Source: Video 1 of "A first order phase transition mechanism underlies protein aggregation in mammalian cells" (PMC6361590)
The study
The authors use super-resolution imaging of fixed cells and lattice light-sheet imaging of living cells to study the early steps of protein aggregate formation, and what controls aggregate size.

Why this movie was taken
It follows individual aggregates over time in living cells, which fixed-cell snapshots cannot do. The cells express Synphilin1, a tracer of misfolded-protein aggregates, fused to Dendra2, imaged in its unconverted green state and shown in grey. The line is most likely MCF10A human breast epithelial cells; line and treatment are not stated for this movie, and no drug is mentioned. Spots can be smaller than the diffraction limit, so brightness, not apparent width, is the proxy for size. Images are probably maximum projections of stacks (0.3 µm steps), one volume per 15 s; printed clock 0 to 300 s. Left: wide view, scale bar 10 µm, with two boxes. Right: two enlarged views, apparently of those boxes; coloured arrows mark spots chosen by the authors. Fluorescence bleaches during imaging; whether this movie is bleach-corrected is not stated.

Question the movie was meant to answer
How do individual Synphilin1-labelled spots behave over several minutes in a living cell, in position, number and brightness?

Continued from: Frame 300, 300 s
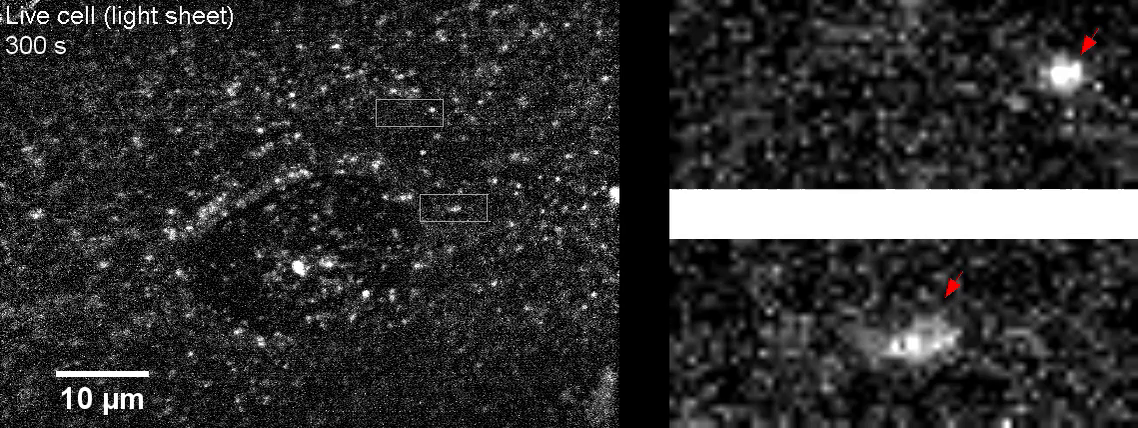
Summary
Misfolded proteins that escape refolding and degradation can cluster, and Synphilin1-Dendra2 marks these clusters. This cell starts with hundreds of small aggregates dispersed through its cytoplasm and crowded along one edge of the probable nucleus. Individual aggregates wander, pause and occasionally jump up to about 2.5 µm in 15 s, by diffusion, motor transport or both.

In the lower enlargement, two aggregates approach at 30 s, stay in contact at 45 s and form one body by 60 s. In the upper one, the intense aggregate closes on its neighbour from 30 to 60 s and they join by 75 s; a faint third contacts them at 135 s and appears to join by 150 s, though whether it stays is uncertain after 165 s. Both bodies last to 300 s, making attachment likelier than chance overlap. Their lobes disappear and sometimes return, so how completely they blend is unclear. The lower body repeatedly spreads and recompacts. Detectable aggregates fall from about 340 to 150, probably largely through bleaching, and the population never gathers into one perinuclear inclusion.

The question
The movie answers this partly. Position is clearest: aggregates move individually and intermittently, without sustained travel toward the nucleus (0–45, 75, 135 and 225–270 s). Number falls locally through probable fusion, from two to one below (30–60 s) and from three to apparently one above (45–75 and 135–150 s). Contacts fell between frames, and identities rest partly on the authors' arrows. Brightness is partly informative: the lower pair's displayed signal at 45 s is recovered to within about 10–15% in the joined body at 75 s, after a dip at 60 s, and the upper body at 75 s is at least as bright as its two partners were at 60 s. Saturation and frame-to-frame fluctuation of about 20% prevent an exact sum. Afterwards the joined bodies fade about as much as persisting aggregates elsewhere. The cell-wide fall therefore cannot be read as clearance, and these selected examples give no fusion rate.

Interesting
1. Joined aggregates may be sticky, slowly mixing clusters rather than liquid droplets: lobes return in the upper body (90 and 225 s). In the paper's second movie, a dim aggregate touches a brighter one at about 80 s and is still partly distinct near 240 s. Confidence is low, because rotation and overlap look similar. Photoconverting one partner before fusion, then imaging both Dendra2 states rapidly, would show mixing.

2. Directed movement may bring distant partners together: the upper encounter closes over three successive steps, the last about 2.5 µm (30–75 s). Motor transport is plausible, but polyglutamine clusters in other cells meet mainly by random motion (PMC6322900), and an identity swap is possible; confidence is low to moderate. Faster tracking with labelled microtubules, combined with acute dynein inhibition or microtubule depolymerisation, would test whether transport sets the encounter rate.

3. Fading has little spatial pattern: about 44% as many aggregates are detectable at 300 s as at 0 s along the nuclear edge, 39% within the nuclear outline and 46% elsewhere. This fits bleaching better than local clearance or selective retention at the nucleus, although spots leaving the imaged depth would add to it. The pattern is fairly clear, its cause uncertain. Bleach-corrected, unsaturated three-dimensional tracking, with and without proteasome or autophagy inhibition, could separate these.

